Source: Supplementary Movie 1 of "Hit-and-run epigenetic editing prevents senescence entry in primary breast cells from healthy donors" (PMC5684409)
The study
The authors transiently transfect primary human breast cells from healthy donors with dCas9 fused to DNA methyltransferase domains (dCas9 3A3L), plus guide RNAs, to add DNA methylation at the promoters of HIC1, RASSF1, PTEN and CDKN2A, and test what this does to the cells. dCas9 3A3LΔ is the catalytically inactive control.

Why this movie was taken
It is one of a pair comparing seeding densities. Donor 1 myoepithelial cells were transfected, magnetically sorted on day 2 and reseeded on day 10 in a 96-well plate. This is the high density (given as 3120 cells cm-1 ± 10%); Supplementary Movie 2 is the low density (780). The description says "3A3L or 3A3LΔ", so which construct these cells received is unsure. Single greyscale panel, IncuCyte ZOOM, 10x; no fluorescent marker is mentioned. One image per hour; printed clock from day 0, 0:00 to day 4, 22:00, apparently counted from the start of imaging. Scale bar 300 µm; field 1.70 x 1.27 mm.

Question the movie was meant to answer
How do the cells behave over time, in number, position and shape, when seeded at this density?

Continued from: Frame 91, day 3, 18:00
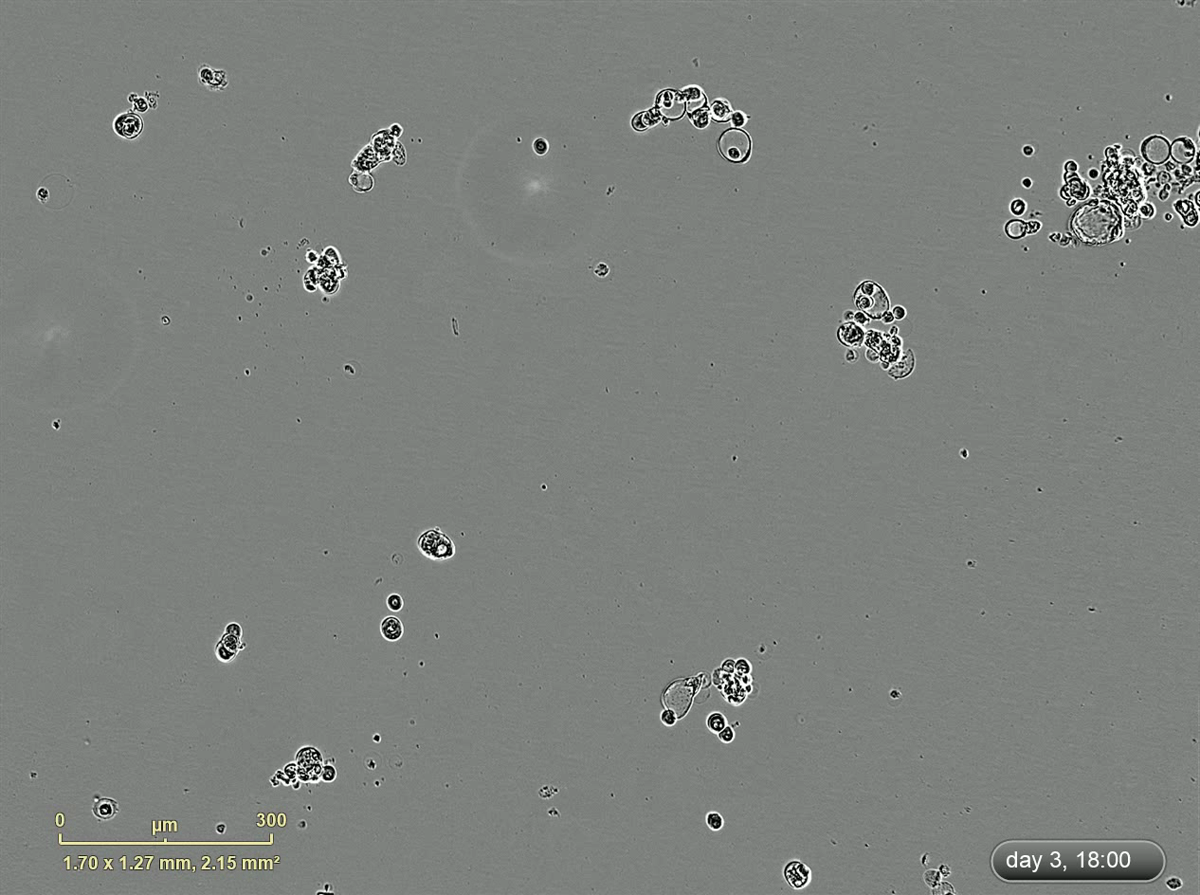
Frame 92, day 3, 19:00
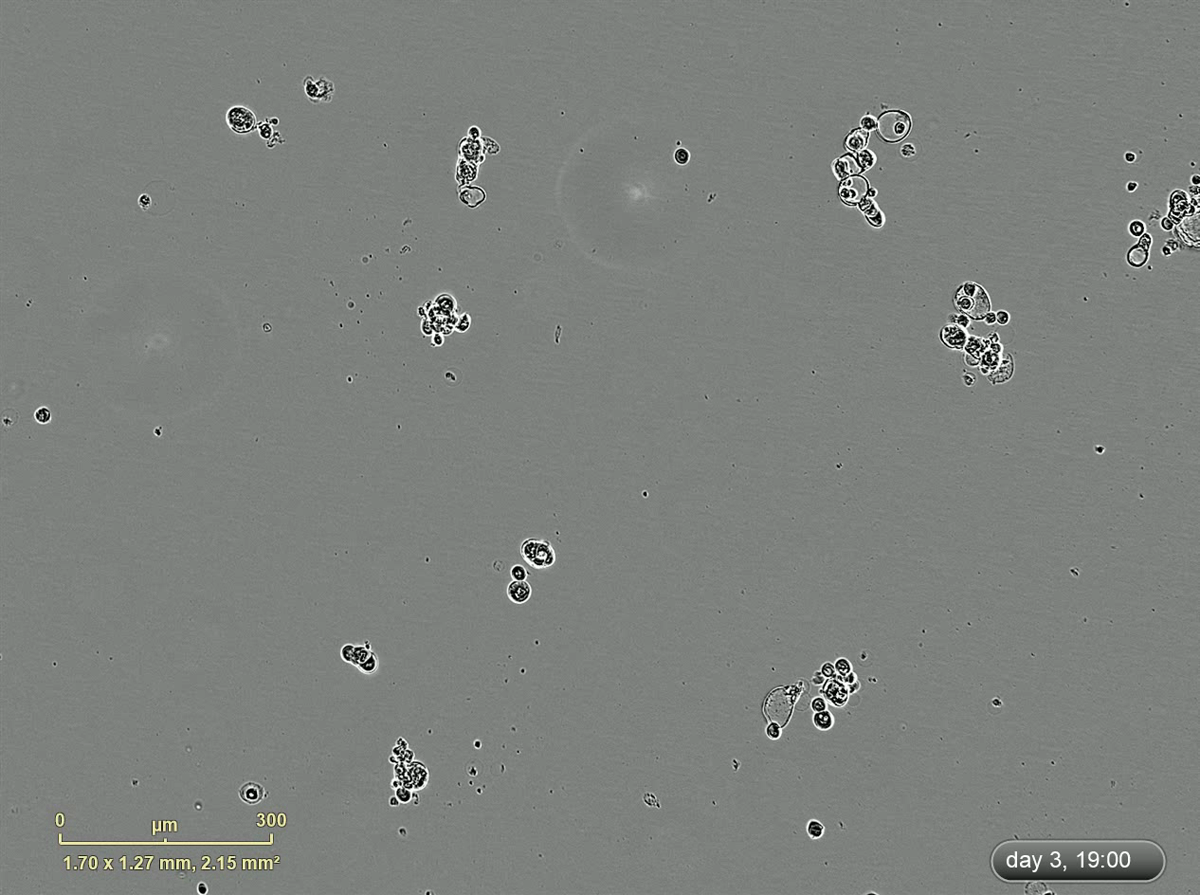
The cells remain unspread, but some contacts in the loose strings prove to be real bonds. The upper-edge string turns by roughly 90° and travels about 120 µm relative to the fixed debris, yet its bulbs and cells keep the same order and nearly the same end-to-end length. Chance crowding would not turn as a unit, so residual cadherin junctions or sticky membrane or debris probably hold it together, stronger than the drift or rolling that moves it. The round cell that reached the right-hand chain's flank also keeps its place.

Gathering continues without protrusions. The large and small round cells travel together about 65 µm toward the stationary lower-middle body, and the smaller now lies against or very near it. Two paired round cells likewise move about 30 µm into a cluster near the lower edge. Local fluid movement could deliver both, though short-range pulling is not excluded.

The field has shifted about 145 µm, carrying much of the granular mass out of view, so this is not cell loss. I see no clear lamella or division.

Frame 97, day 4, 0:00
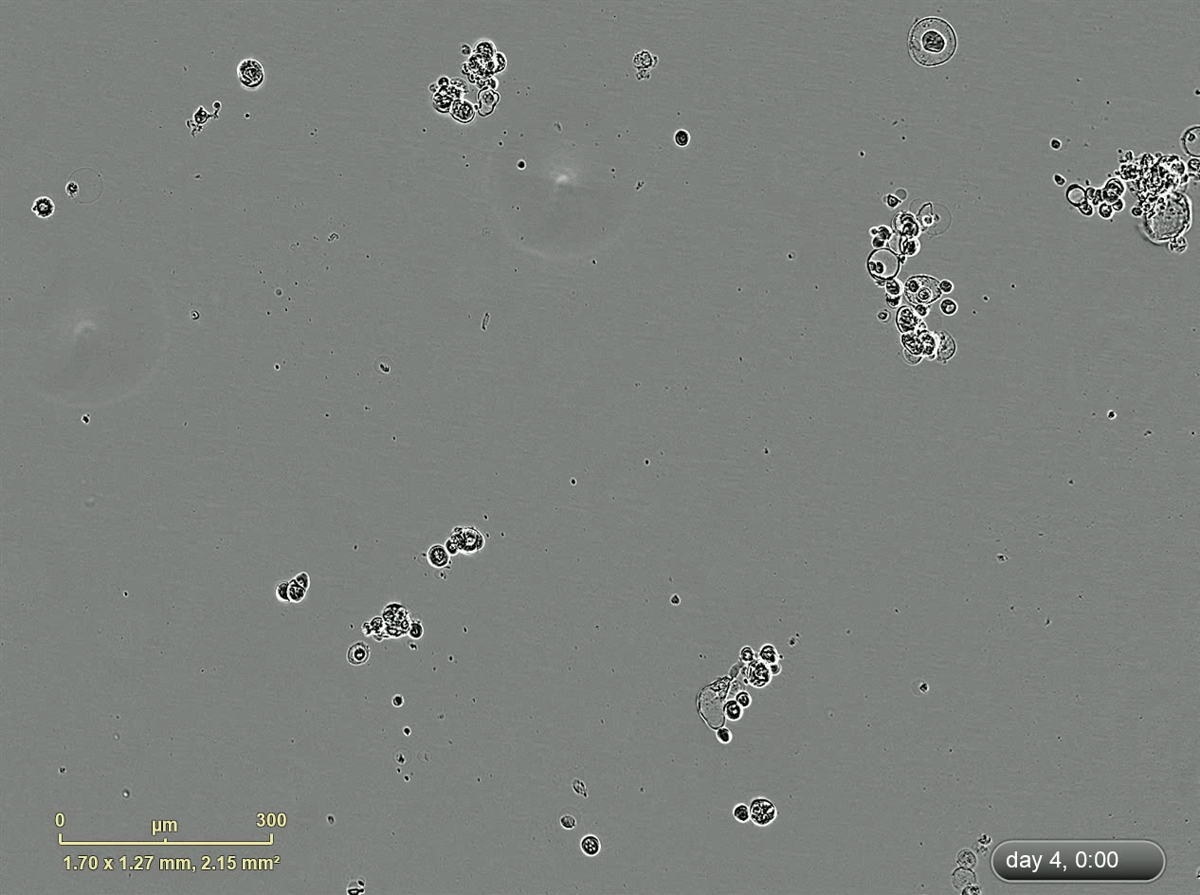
Loose cells and clumps are still aggregating without spreading, while the swollen bodies look increasingly fragile. The upper-edge string turns, folds and meets the right-hand chain by 23:00, forming one loose assembly that stays joined at day 4, 0:00. Two knobbly groups on the left, about 220 µm apart at 19:00, join by 22:00. Drift with residual cadherin or membrane adhesion still fits. Contact is not sufficient, though: two lower-left clumps touch at 21:00 and are apart by 22:00.

The end bulb of the string, sharply outlined at 23:00, is a faint ghost within an hour, and another faint shell surrounds a small cell near the left edge. Membrane rupture, letting contents mix with the medium, is likely and partly restores my dying-cell reading; defocus could mimic it. A crisp shell about 70 µm wide, entering at the top with one dense body inside, shows that not every bulb fails.

Near the bottom, two separately arriving round cells end up touching, so this is not division. The right-edge mass is re-entering, not growing. I see no clear lamella or division.

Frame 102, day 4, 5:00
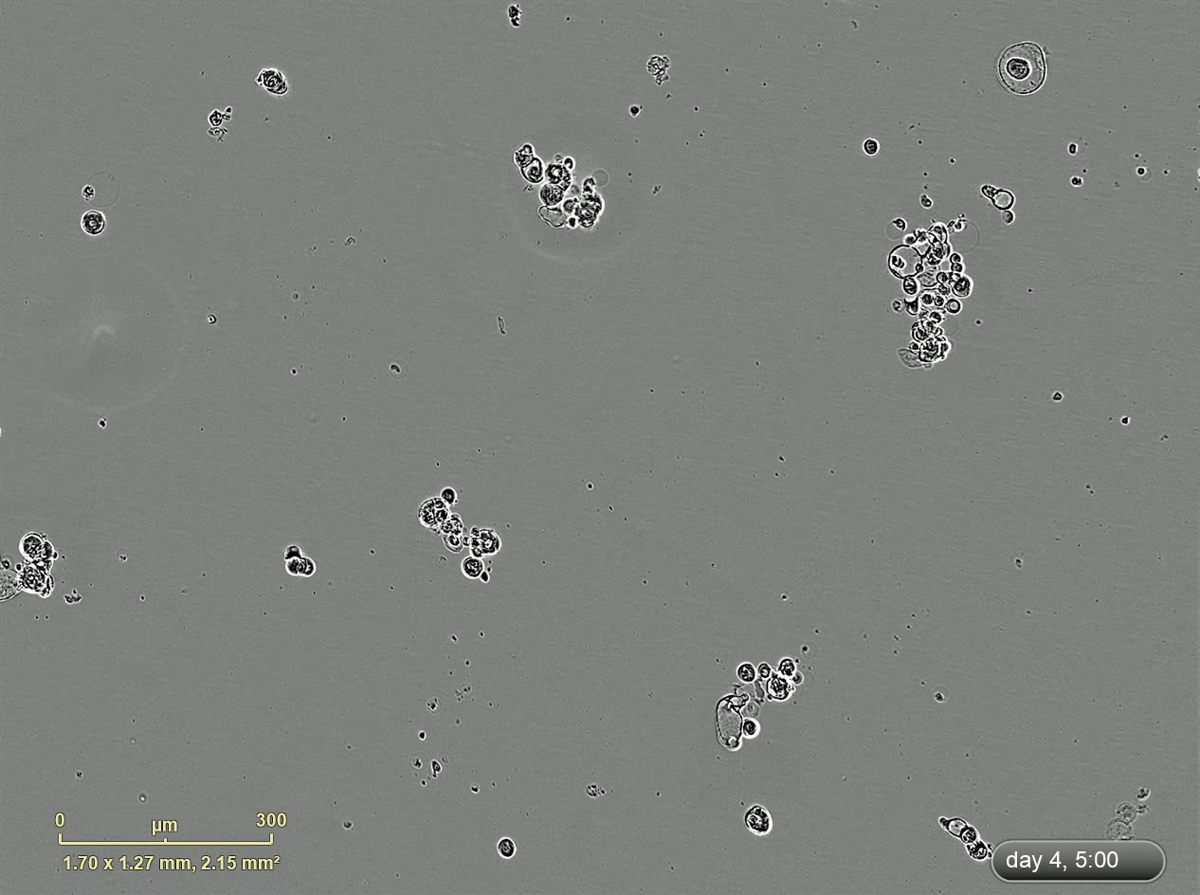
The cells still show no sign of spreading, and their aggregates are now breaking and recombining as they drift. The small cells attached to the granular mass at the right edge part from it by 2:00. Still strung together, they drift toward the large right-hand assembly, and most appear to join its flank by 5:00, leaving a bulb and a few cells behind. These links therefore hold unevenly, as patchy residual cadherin or sticky debris might.

On the left, two clumps about 160 µm apart meet by 2:00–3:00 and stay linked. The upper clump and the intact shell both drift toward the upper edge and then back, favouring local fluid movement over crawling.

The two ghost shells stay equally faint, which favours permeabilised, probably dead remnants and weakens my defocus alternative. The two round cells touching near the bottom now resemble one oval body; stacking, compaction or entosis could explain this. The granular mass drifts out of view, so this is not loss. I see no clear lamella or division.

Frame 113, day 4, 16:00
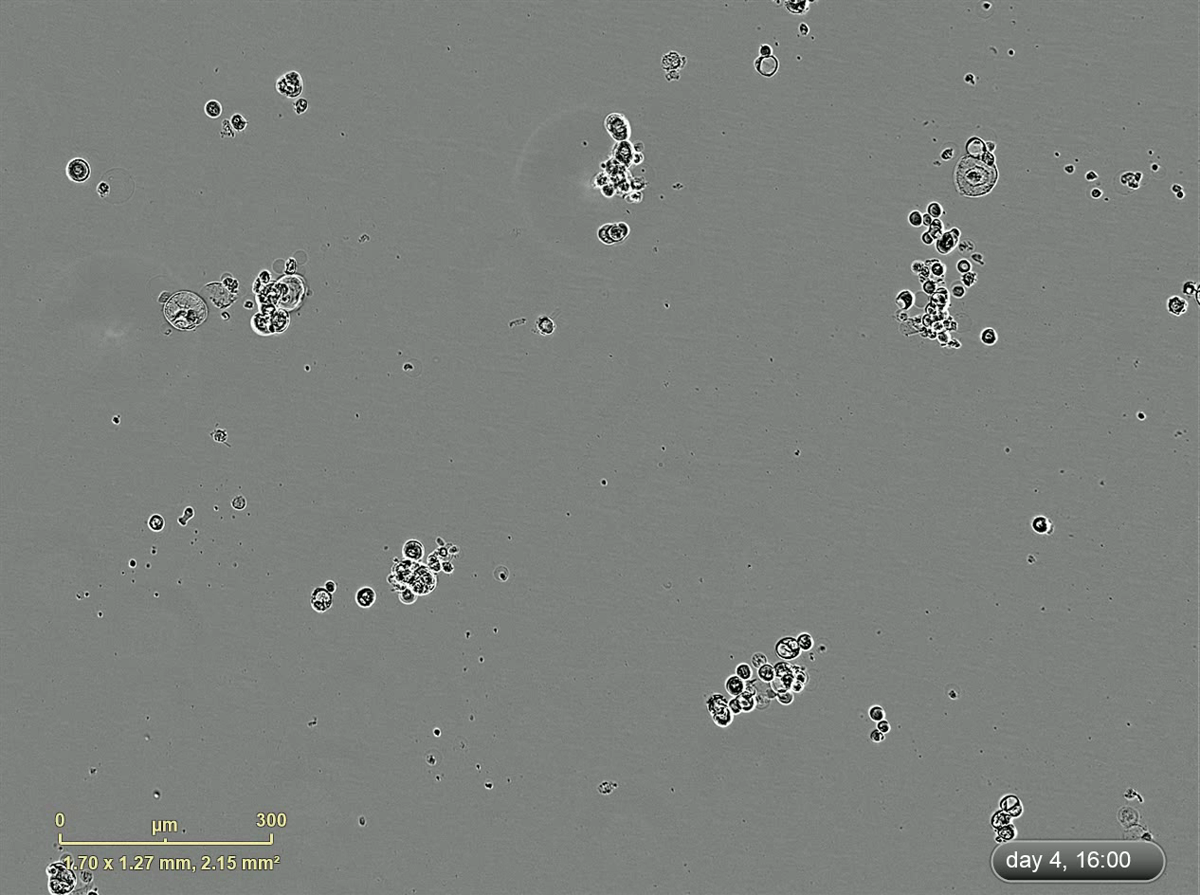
The aggregates are now coming apart faster than they consolidate, which fits weak residual adhesion and probably progressive cell death. The right-hand assembly still gains cells on its flank until about 9:00. Between 11:00 and 12:00, however, its upper, bulb-bearing part detaches as a group and comes to lie clearly to its right. The remainder loosens into separate strings by 16:00. The upper-middle cluster also sheds what is probably its end bulb with one attached cell.

The swollen bodies are failing too. The large elongated bulb in the lower-right group shrinks from 7:00 and is gone by 10:00, probably through rupture or collapse. The crisp shell drifts to the assembly, then shrinks from about 70 to 60 µm between 14:00 and 16:00 and turns granular, as if its membrane barrier is failing.

Cohesion persists locally: the lower-middle chain folds into a compact clump by 12:00, by residual contraction or passive rearrangement. The oval body joins the lower-right group and now looks knobbly, so entosis remains unsupported. I see no clear lamella or division.

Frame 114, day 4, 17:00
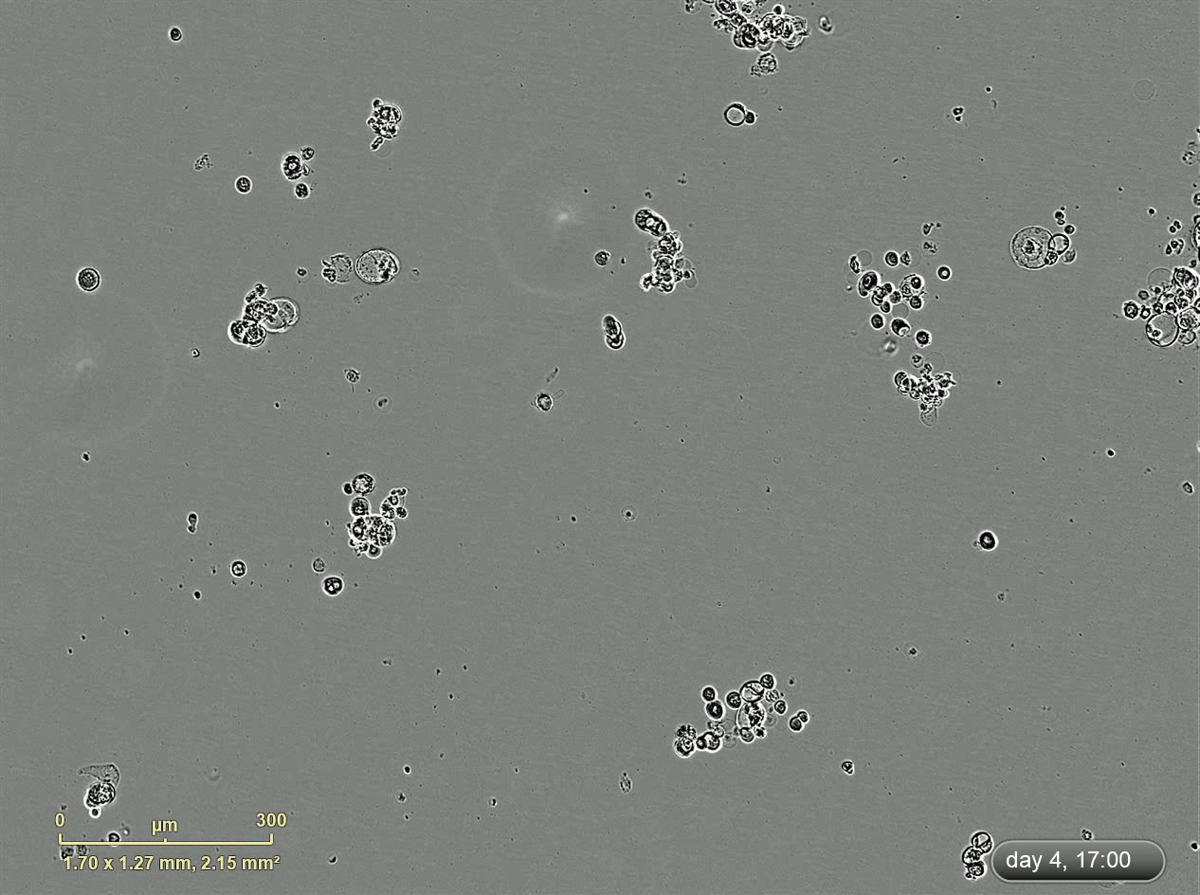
The aggregates are still being carried and reshuffled rather than reattaching, with linked and loosening bodies side by side. After allowing for the field shift of roughly 65 µm, the debris and the lower-right trio have not moved, but the left granular sphere has travelled about 335 µm in an hour and the upper-middle and lower-middle clumps over 100 µm in different directions. Local fluid swirls explain this better than crawling.

Some bonds survive: the right-hand granular sphere and its shell turn by about 90° still joined. A round cell with a small bud reaches the lower-middle clump, and two cells of a small chain reach the lower-right group, leaving the third behind. The upper right-hand string, by contrast, opens into loose cells, as expected if residual adhesion is patchy.

A thin, granular sheet on the lower-left clump is more likely collapsed membrane than a new lamella. Masses at the top and right are partly re-entering, not growing. I see no clear division.

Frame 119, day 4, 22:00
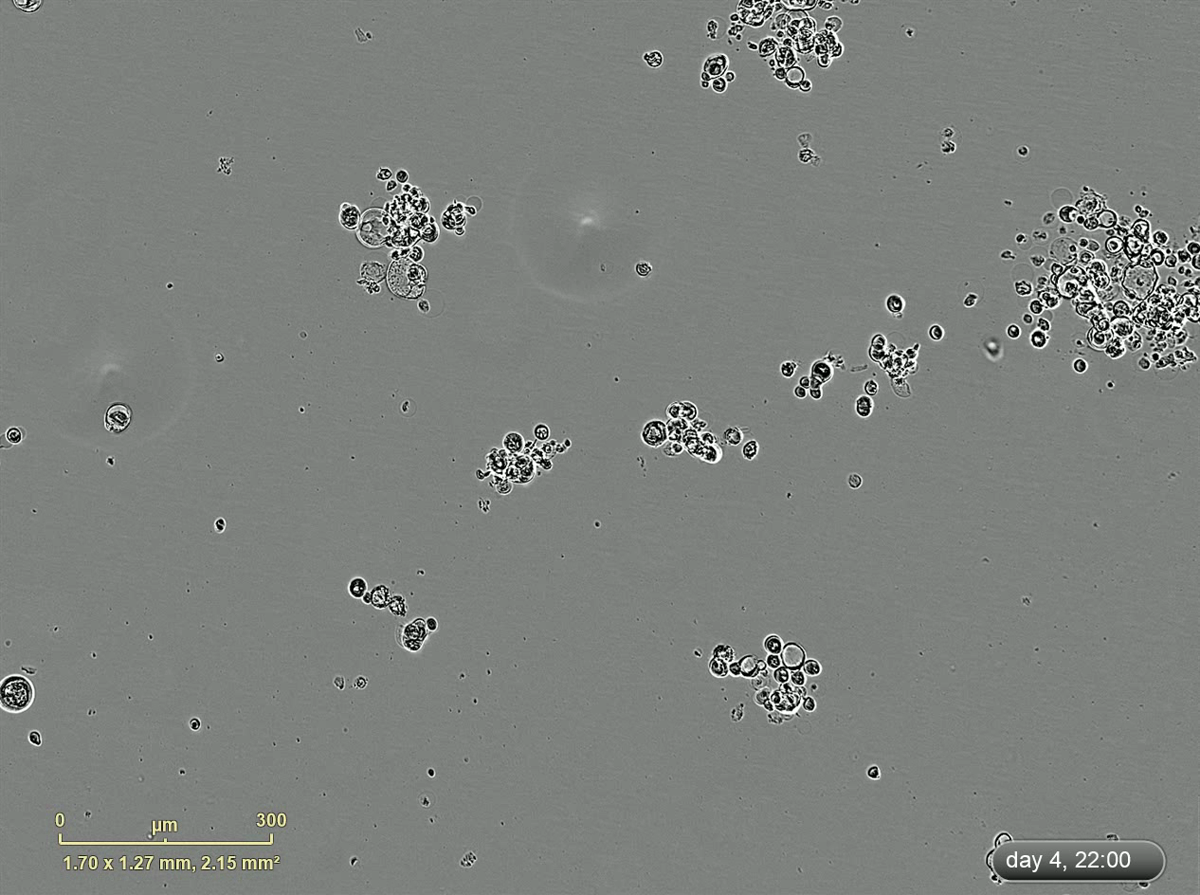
The detached cells end the movie in larger aggregates, but collected by drift rather than regrown as attached tissue. In the upper left, the bulb-bearing clump, the granular-sphere group and the neighbouring clump converge by 19:00 and remain together through 22:00, as residual cadherin or sticky membrane would allow. At the right edge, a mass at least 260 µm across drifts into view and gathers the granular sphere and its shell, so its size reflects arrival, not proliferation.

Binding remains patchy: the sheet-bearing lower-left clump comes close to the lower-middle clump at 20:00 without clearly touching it, lies well over 200 µm away by 21:00, and meets a small chain of cells instead by 22:00. It had travelled about 300 µm in one hour with its sheet still attached, which supports collapsed membrane over an anchored lamella. The right-hand granular sphere, still intact at 21:00, can no longer be made out by 22:00, probably through collapse, though overlap could hide it.

Overall, early spreading and traction gave way to lasting detachment and probably widespread death. I see no clear division, but drift prevents a reliable survival count, and the uncertain construct prevents attributing this to methylation.

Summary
Myoepithelial cells balance integrin grip and actin-driven spreading against junctional cohesion and actomyosin contraction, a mechanism inferred here from shape and motion. At day 0, 0:00, very roughly 150 mostly attached cells were scattered, many with lamellae all around. Within about 2 h many polarised, and by 8 h they formed islands. Their footprint shrank from about 16% of the field at 2:00 to 6% by 15:00. A few single cells already shrank or blebbed, then became faint shells, so some death probably began on day 0.

Through day 1, star-shaped islands and chains pulled against anchored arms. Some arms withdrew, some leading cells broke away, and the remaining bodies recoiled, fused or rounded up (clearest from 9:00 to 16:00). Clear, thin-walled domes appeared from 7:00, and one turned into a faint shell between 17:00 and 18:00.

By day 2, 10:00 few spread cells remained and bulbs were common. From day 3 onward, rounded cells and clumps mostly drifted, joining and parting through patchy, probably residual adhesion. On day 4 more bulbs became ghosts or disappeared, while drift built larger aggregates. Lasting detachment is visible; widespread death is likely but unmarked. I saw no clear division.

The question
The movie answers this largely. Shape is clear: spread cells (day 0, 0:00) become armed islands and spindles (day 1, 9:00), then almost entirely rounded cells, clumps and bulbs (from about day 2, 10:00). Position is clear in outline: scattered cells gather by traction and crawling, then are redistributed largely by passive drift (day 3, 19:00; day 4, 22:00).

Exact number is not resolved, because clustering and drift prevent counting, but nothing shows expansion: cover falls to about 3% on day 2, and its rise to about 9% at the end comes from arriving masses. In the low-density partner, Supplementary Movie 2, about 20 cells stay spread, visibly divide (for example day 2, 11:00–12:00), grow from about 2% to 20% cover by day 4, 22:00, and nearly fill the field by day 7. So the dense culture failed to proliferate where the sparse one grew. With one field each, and roughly twice the stated number of cells in this one if the unit is cm⁻², density is a good candidate cause but is not isolated from well-to-well differences. The uncertain construct prevents any conclusion about methylation.

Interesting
1. Clustering preceded lasting detachment here, whereas sparse cells stayed spread. Excess contractility or cohesion may have overcome weak substrate grip, with detachment-induced death following; in one human mammary line that death is mainly non-apoptotic (PMC4669778). Poor coating or toxicity in this well could do the same, and some single cells probably died first. I am moderately sure of the order, not the cause. Test replicate wells across several densities, ROCK or myosin inhibition, P-/E-cadherin blockade and stronger matrix coating, with a caspase reporter and untransfected controls.

2. Thin-walled domes and hollow spheres formed from day 1. One dome failed within a day, while one presumed sphere seemed to persist for at least 27 h. They could be swollen dying cells, released vesicles or fluid-filled cysts. I am sure they exist, but not what they are. Membrane and nuclear dyes, propidium iodide, annexin V and confocal imaging would separate these.

3. Leading cells broke from chains, and the bodies left behind sprang together, suggesting traction can exceed junction strength. I am fairly sure of the breakage; the force balance is inferred. Traction-force microscopy with cadherin and myosin reporters, imaged every few minutes, would show whether junctions or substrate adhesions fail first.

